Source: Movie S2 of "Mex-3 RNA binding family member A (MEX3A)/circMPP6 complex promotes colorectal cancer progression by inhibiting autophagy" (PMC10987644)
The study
The authors examine what MEX3A does in human colorectal cancer cells and test whether it undergoes liquid-liquid phase separation, and whether its predicted intrinsically disordered regions (IDRs) matter for this. They compare full-length MEX3A with two IDR truncation mutants.

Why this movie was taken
It is the full-length MEX3A case in SW480 cells, a human colorectal cancer line, in a fluorescence recovery after photobleaching (FRAP) set. Living cells express full-length MEX3A fused to EGFP (green; brightness reports the amount of unbleached tagged protein). One cytoplasmic droplet was bleached with a 488 nm laser (90% power, 30 s by the methods) on a Zeiss LSM880 confocal with fast Airyscan. Single green channel, one panel, close-up on black. Images were recorded every 0.5 s, with tracking for 6 min after bleaching according to the methods. No clock or scale bar is visible in the frames seen; the file probably contains many repeated frames.

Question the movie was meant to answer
How does the green signal of the droplet behave over time around and after bleaching, and to what extent and how fast does it change, if at all?

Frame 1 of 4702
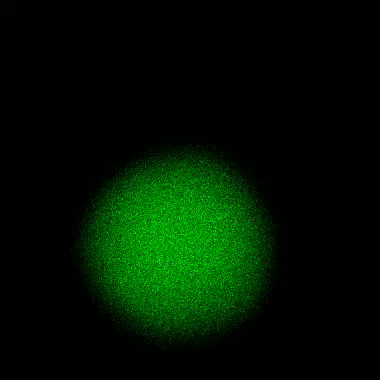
Full-length MEX3A-EGFP is concentrated in a single rounded cytoplasmic droplet of a living SW480 colorectal cancer cell. MEX3A is known from other work to bind RNA through two KH domains and to carry a RING domain typical of E3 ubiquitin ligases. Its predicted disordered regions could make many weak, short-lived contacts with other MEX3A molecules, partner proteins and RNA, enough to gather the protein into a condensate without a membrane. In a liquid condensate, molecules keep moving inside and swapping with the dilute cytoplasmic pool even though the droplet looks steady.

Bleaching destroys EGFP fluorescence but should leave the protein in place, so any returning signal would report unbleached MEX3A-EGFP moving in. Return from one side would suggest mixing within the droplet, whereas return after bleaching the whole droplet would require supply from the cytoplasm. A gel or solid aggregate would stay largely dark.

The droplet now appears full of unbleached protein, brightest centrally and fading toward its edge, with no dark bleached patch, so this is probably the pre-bleach state. The near-circular outline fits surface tension rounding a liquid, but shape alone cannot prove it. The fine grain is probably detector noise, and the dark surroundings may still hold dilute MEX3A below the display threshold.

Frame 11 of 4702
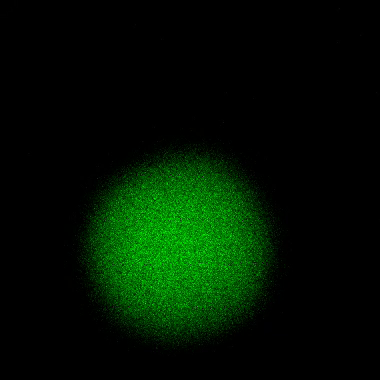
The MEX3A-EGFP droplet holds steady over these ten frames: it keeps its rounded outline, its centre-to-edge gradient and about the same brightness, with no bleached patch. The tagged protein therefore still looks unbleached, and the imaging light alone has not visibly dimmed it, which makes this a useful baseline for judging any later loss and return of signal.

The fine grain is rearranged from frame to frame while the overall profile stays put, which supports detector noise over real clusters inside the droplet. The slight differences at the rim are no larger than this flicker, so they give no sign of growth, fusion or drift.

A steady droplet does not mean still molecules. MEX3A could be entering and leaving at equal rates, or be locked in place, and both would look the same here. Only bleaching can separate them, by marking one population as dark.

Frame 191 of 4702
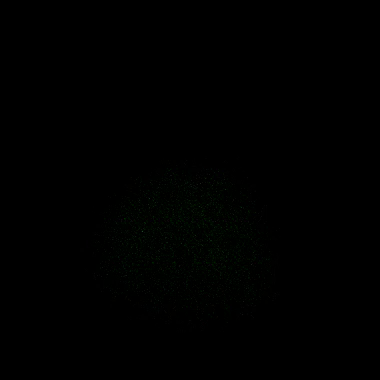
The MEX3A-EGFP droplet loses all its visible fluorescence in a single abrupt step just after the last frame, almost certainly because the laser has bleached it; the bleaching itself is not shown. The loss spans the whole droplet rather than one spot, so no bright reservoir remains inside to refill a dark patch. Any substantial recovery must therefore draw on unbleached MEX3A-EGFP from the cytoplasm, including parts of the droplet's surroundings outside the imaged plane.

Recovery has already begun within this interval. The droplet is essentially black at first, then scattered faint signal appears in its place and builds steadily to about 3% of the starting interior brightness, filling roughly the original footprint. The protein body has therefore probably stayed in place, and the rise from nothing points to molecules exchanging in, or EGFP leaving a reversible dark state, more than to EGFP that escaped bleaching. The lowest signals may be cut off by the display, so the earliest part of the rise could be hidden. There is no bright rim to mark entry from the edge.

A long bleach could also deplete the nearby mobile pool, as molecules pass through the beam, and so limit later recovery. The black state at the start of this rise is the floor for measuring it.

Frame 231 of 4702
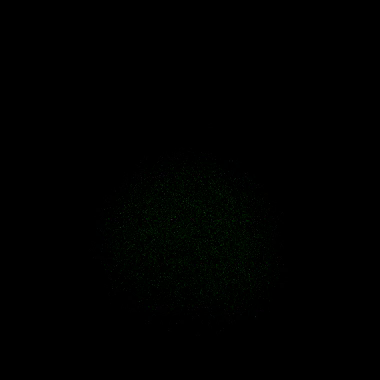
The droplet continues a slow, weak recovery. MEX3A-EGFP signal rises gradually across the interval rather than jumping in one frame, from about 3% to between 4 and 5% of the starting interior brightness, so as recorded the droplet is still almost black.

The gain spreads through the interior, including the lower part that was faintest after bleaching, with no bright rim advancing inward; the fall from centre to edge already has the same shape as before bleaching. If unbleached MEX3A is arriving from the cytoplasm, this pattern suggests that molecules mix inside the droplet faster than they enter it, so supply or crossing the boundary would set the pace. Entry from above and below the imaged plane could also look even.

Other causes remain possible at this low level: some EGFP can return from a reversible dark state without any protein moving, and a small focus change could add light. A continued climb well above this level would favour exchange. Repeated frames prevent a reliable rate from frame number alone.

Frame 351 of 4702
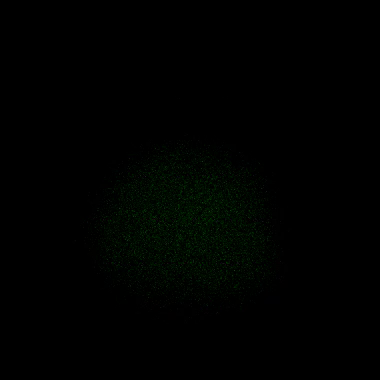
The droplet keeps regaining MEX3A-EGFP signal, and the gain now shows as recorded, without brightening, although it is still only a small fraction of the pre-bleach level. The continued climb makes exchange with unbleached protein from the cytoplasm more likely. EGFP returning from a reversible dark state usually does so within seconds, so it probably explains less of this later rise, but a slow focus change remains possible.

Signal returns throughout the same rounded footprint, strongest in the middle and fading outward, much like the original profile. The scaffold that concentrates MEX3A therefore probably survived bleaching, with bright molecules taking up places as dark ones leave. With still no bright rim, the earlier idea holds that entry or supply, more than mixing inside, sets the pace.

The low level so far could mean slow exchange, a depleted cytoplasmic pool or a large bound fraction. Only a later plateau can separate slow from incomplete recovery.

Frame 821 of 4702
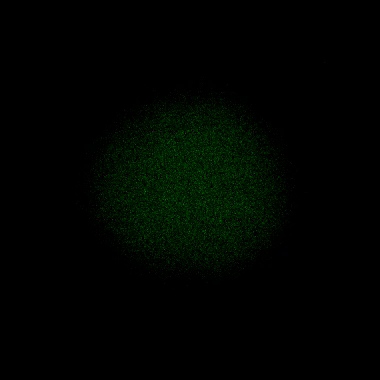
The droplet keeps exchanging MEX3A, and the gain is now clear: interior EGFP signal climbs gradually from about 9% to 22% of its starting level, with no jump and no plateau yet, although the droplet remains dim. Because the rise continues long after bleaching, import of unbleached protein is now more likely than EGFP returning from a dark state. The interior brightens broadly with no bright rim, which still fits mixing inside that is faster than entry.

The droplet also shifts by about a quarter of its diameter, mostly in the first half of the interval, then wanders slightly. Recovery travels with it, so the returning MEX3A is collecting in this droplet and is not just general cytoplasmic haze. Cytoplasmic flow, cell movement or stage drift could all cause the shift, and an accompanying focus change could account for part of the gain.

Its outline looks narrower midway, then broader, and rounded again by the end. This could be a soft condensate deforming and relaxing, but faint edges make that tentative.

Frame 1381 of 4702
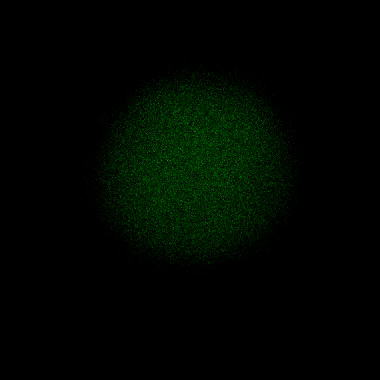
The droplet keeps taking up unbleached MEX3A-EGFP throughout this interval. Its interior hardly brightens at first, then climbs more clearly, from about 22% to 30% of the starting level overall, broadly and with no bright rim. The early pause is not a pause in uptake: the droplet spreads to a wider outline while its interior holds nearly level, so the signal summed over the whole imaged section keeps rising steadily, by about half over the interval. There is still no plateau, and the droplet remains well below its pre-bleach level. Import therefore remains slow, limited probably by entry or a depleted cytoplasmic pool, and a long-lived bound fraction is still possible.

The later brightening of the interior coincides with the outline contracting slightly again and with a shift of a little over a tenth of the droplet's diameter, so part of it may reflect shape or the droplet moving nearer the focal plane, and a change of exchange rate cannot be inferred.

The droplet also becomes slightly oval midway and is nearly circular by the end. This strengthens the earlier hint of a soft condensate that cytoplasmic forces deform and surface tension rounds again, although rotation of an uneven body or a different optical slice could look similar.

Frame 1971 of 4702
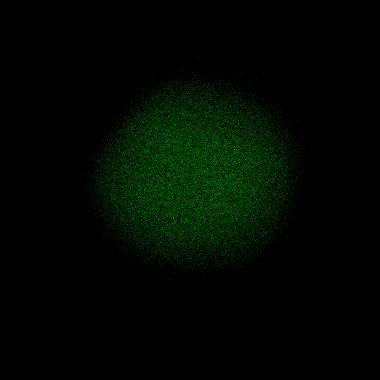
The droplet goes on gaining MEX3A-EGFP slowly. Its interior is modestly brighter than at the last note, with most of the gain by about two-thirds of the interval and little clear change afterward. That slowing could be an approach to a plateau, but it is too short and too close to the noise to call. The droplet remains far below its pre-bleach brightness, so most of its MEX3A-EGFP is probably still the bleached population, exchanging slowly or held in long-lived contacts, unless the cytoplasm has few bright molecules left to supply.

The gain is again broad, with no bright rim, so mixing inside still appears faster than entry.

The droplet becomes a mild, tilted oval and ends wider than tall, with little net displacement. Because it does not round up again here, this weakens the earlier suggestion of prompt relaxation by surface tension. Continuing cytoplasmic forces, a more viscous condensate or a changed optical slice could each explain the persistent oval.

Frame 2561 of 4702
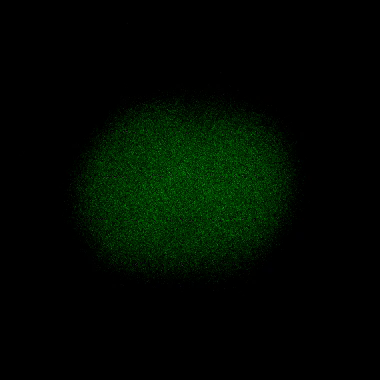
The droplet's interior recovery has nearly stalled, but the droplet itself is spreading. Interior MEX3A-EGFP brightness stays close to two-fifths of the pre-bleach level with little change beyond flicker, while the visible footprint grows by about a tenth and the signal summed over the whole section rises by a similar amount. The flat interior could mean that exchange is approaching a plateau, with most bleached MEX3A held in long-lived contacts or few bright molecules left to supply. The rising total could instead mean that MEX3A is still arriving and enlarging the droplet, or that the droplet is flattening and so showing more of itself in the imaged plane. Focus drift or imaging-light bleaching could also mask a small gain inside.

The droplet is mildly oval early on, then tilts and stretches into a broader, flatter oval that persists to the end, about a third longer than wide, while its centre swings out by nearly a fifth of its diameter and comes partly back. This fits a soft body being deformed, probably by cytoplasmic forces, together with some growth or spreading. Rotation of an uneven body or a different optical slice remains possible. Without clear rounding afterward, the shape does not establish liquid relaxation.

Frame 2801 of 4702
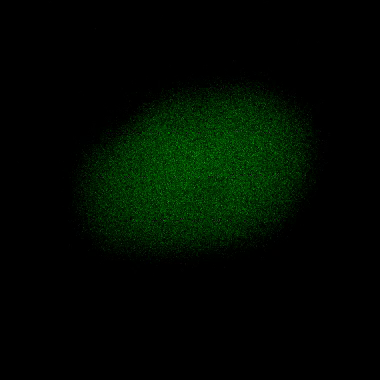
The droplet is being drawn out into a longer, tilted oval while its interior brightens again. MEX3A-EGFP signal inside rises by nearly a tenth, to a little over two-fifths of the pre-bleach level, and the signal summed over the section rises by about 6%. The earlier pause was therefore not a final plateau. Some of the interior gain could come from the droplet narrowing and thickening, because its footprint shrinks by about 5%, or from a focus change, but the rising total suggests that slow import continues.

The elongation builds gradually, until the droplet is about one and a half times as long as it is wide: the oval tilts first, then narrows across its short axis as it lengthens, and one long flank flattens while the centre shifts by a little over a tenth of the droplet's length. This progressive change of outline is more than rigid drift and fits a soft condensate pressed or sheared by something in the crowded cytoplasm, though nothing doing so is labelled. Because it moves further from round, any surface tension is either outweighed by a sustained force or acts slowly against a viscous interior. An uneven body turning through the imaged plane remains an alternative. No neck or second droplet appears, so neither fission nor fusion is evident.

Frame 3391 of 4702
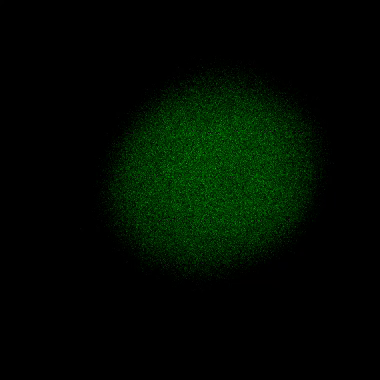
The droplet relaxes from its drawn-out oval to a much rounder, still mildly oval body, reversing most of the stretch described last time. After lengthening very slightly more, its long axis shortens and its short axis widens, modestly at first and more clearly in the second half, so that the long axis falls from about 1.6 to 1.2 times the short one; the flattened flank regains its curve only near the end. This fits a soft condensate whose surface tension rounds it once a deforming force eases, so the earlier elongation was not permanent. The gradual return would suit a viscous interior, but the force may simply have faded slowly. An elastic gel springing back, or an uneven body turning through the imaged plane, could look similar.

Interior MEX3A-EGFP brightness rises a little midway and then eases back, ending about level at a little over two-fifths of the pre-bleach value. The footprint and the signal summed over it both grow by nearly a tenth, so the droplet may still be gaining MEX3A slowly, or spreading through the imaged plane as it rounds. If the rounding is real flow, the droplet can change shape while much of its bleached MEX3A remains unreplaced. Shape relaxation and exchange with the cytoplasm are separate properties, and limited bright supply could still hold recovery down.

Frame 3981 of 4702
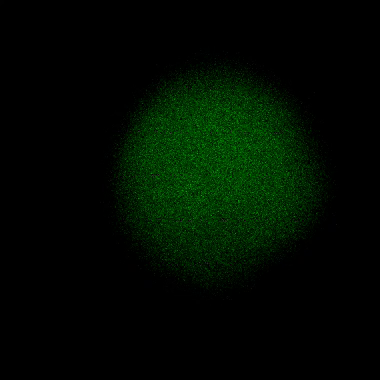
The droplet stays soft-looking but does not settle into a perfect sphere. It finishes rounding and is almost circular through the first half, then narrows toward one pole, and the flanks beside that pole flatten. It ends very slightly elongated on a different axis from the earlier stretch, with little net displacement. A new axis suggests local, changing forces from the crowded cytoplasm on a deformable condensate, with surface tension pulling it back only between them. An uneven body turning through the imaged plane still fits as well.

MEX3A-EGFP keeps returning, but very slowly: interior brightness gains about 4% and ends a little under half the pre-bleach level, and the signal summed over the section gains about 7%. Recovery is therefore levelling off rather than finished. The tapered end is dimmer than the rest, probably because the droplet is thinner or less in focus there, so it need not mean that less unbleached MEX3A has entered that side. Slow exchange, long-lived binding and a depleted bright pool still cannot be separated.

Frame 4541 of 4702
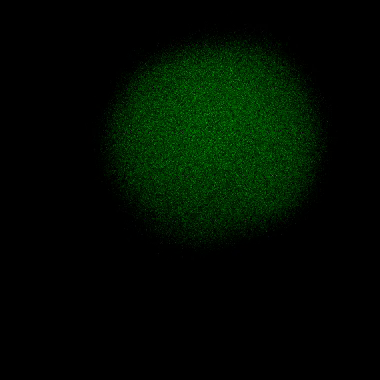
The droplet is carried steadily through the cell, by about a fifth of its diameter over the interval, without a single jump. It moves as one body, so cytoplasmic flow, cell movement or stage drift could carry it. Unlike the earlier wandering, this shift keeps one main direction, but with no other structure in view its source cannot be named.

The droplet also changes shape as it moves. The tapered pole fills out early, then a tilted outline with flattened flanks appears, and by the end the droplet is slightly wider than tall. Its footprint grows by about 8%. This further change of axis fits a soft condensate under changing local forces, although a turning uneven body or a different optical slice remains possible.

Interior MEX3A-EGFP signal creeps up to nearly half the pre-bleach level, its highest since bleaching, then slips back as the droplet widens near the end, for no net gain; the signal summed over the section ends about 4% higher. Recovery in the interior has therefore all but levelled off, and the last dip fits flattening or a focus change more than loss of MEX3A. Slow exchange, long-lived binding and limited bright supply remain unresolved.

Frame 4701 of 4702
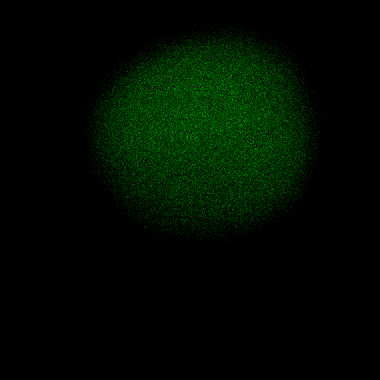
The droplet ends the recording with only partial recovery, and its interior dims slightly, by about 5%, to a little under half of the pre-bleach level. It drifts gradually by about a twentieth of its diameter and becomes wider still relative to its height, with one shoulder flattened for much of the interval. The signal summed over the section falls by only about 2%, so the dimming fits widening, defocus or imaging-light bleaching more than MEX3A leaving. The droplet keeps its identity as one body, without dissolving, splitting or fusing.

Across the movie, near-complete bleaching was followed by a slow, even return that kept slowing and levelled off late. Some unbleached MEX3A therefore probably entered from the cytoplasm, while more than half of the interior signal was not restored. A viscous condensate that exchanges part of its MEX3A slowly fits this and the changing outline, but a soft gel also could. The footprint ends about a third larger than before bleaching, so growth or flattening is mixed into the recovery. Loss of cytoplasmic EGFP during the long bleach, imaging-light bleaching or focus change could make recovery look lower than the true exchange. This droplet alone cannot show whether the IDRs set that mobility; that needs the truncation mutants.

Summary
MEX3A-EGFP gathers into a cytoplasmic droplet, probably through weak contacts between its disordered regions, its partners and RNA. Bleaching darkens the protein already there, so returning signal mainly reports unbleached MEX3A arriving. The droplet was bright and steady in frames 1-11, then went black in one step before frame 17. Faint signal returned from about frame 41 and interior brightness climbed to about 3% of its starting level by 191, 9% by 351, 22% by 821, 30% by 1381 and 39% by 1971. It then paused, rose slowly to a peak near 48% around 4321, and ended near 44%. Signal summed over the whole section reached about 60%, because the footprint also grew by about a third. The droplet drifted by about 0.8 of its diameter overall. It was drawn out to about 1.6 times as long as wide near 2825, was almost circular near 3625, then deformed on other axes. No clock is visible, and frame numbers give order, not seconds; the methods state 6 min of tracking.

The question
The movie answers it for this droplet. Essentially all visible signal is lost at once, and recovery is gradual and partial: the interior regains a little under half of its starting displayed brightness. It reaches half of its own final level at about frame 900, one-fifth of the way through; if the file spreads the stated 6 min evenly, that is a little over a minute. The curve keeps slowing and levels off late, not abruptly. This supports slow exchange of part of the MEX3A with the cytoplasm. A true mobile fraction cannot be given, because the display cuts off the faintest signal and depletion of the cytoplasmic pool, imaging bleaching, growth and focus are not corrected. In the companion SW480 movie of the mutant lacking the IDRs, the punctum regains only about 3%, and in DLD-1 about 16%. EGFP switching back on by itself therefore probably explains little of the recovery here. An IDR-only SW480 droplet regains about 60%. These are single examples, but they agree with the IDRs supporting exchange.

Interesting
1. Signal returned throughout the droplet without a bright inward-moving rim: by frames 191-600 the fall from centre to edge already had the pre-bleach shape. MEX3A may mix inside faster than it enters, making the boundary or supply limiting, as theory allows [PMC11424094]. Confidence is moderate, because entry from above and below could look even. Whole-droplet bleaching does not separate a liquid from clustered binding sites; half-droplet bleaching can [PMC9758202].

2. The footprint grew by about a third over frame 1, most of it after 1971, when interior brightness changed little. Much of the late rise in summed signal is therefore spreading, not brightening. The droplet may be taking up more material, so some recovery could be net growth and not exchange. Confidence is high that the outline grew and low on the cause, since flattening or a different optical slice fits too. Time-lapse volumes with a second, unbleached droplet marker would separate these.

3. The droplet elongated to a maximum near 2825, rounded by about 3625, then deformed on new axes by 3981 and 4541. It may be soft and viscous, pushed by cytoskeleton or organelles. Confidence is moderate for deformation and low for its cause, since a turning uneven body fits. Volume imaging with labelled actin and microtubules, plus depolymerising drugs, would test it; fusion assays would distinguish liquid from gel.

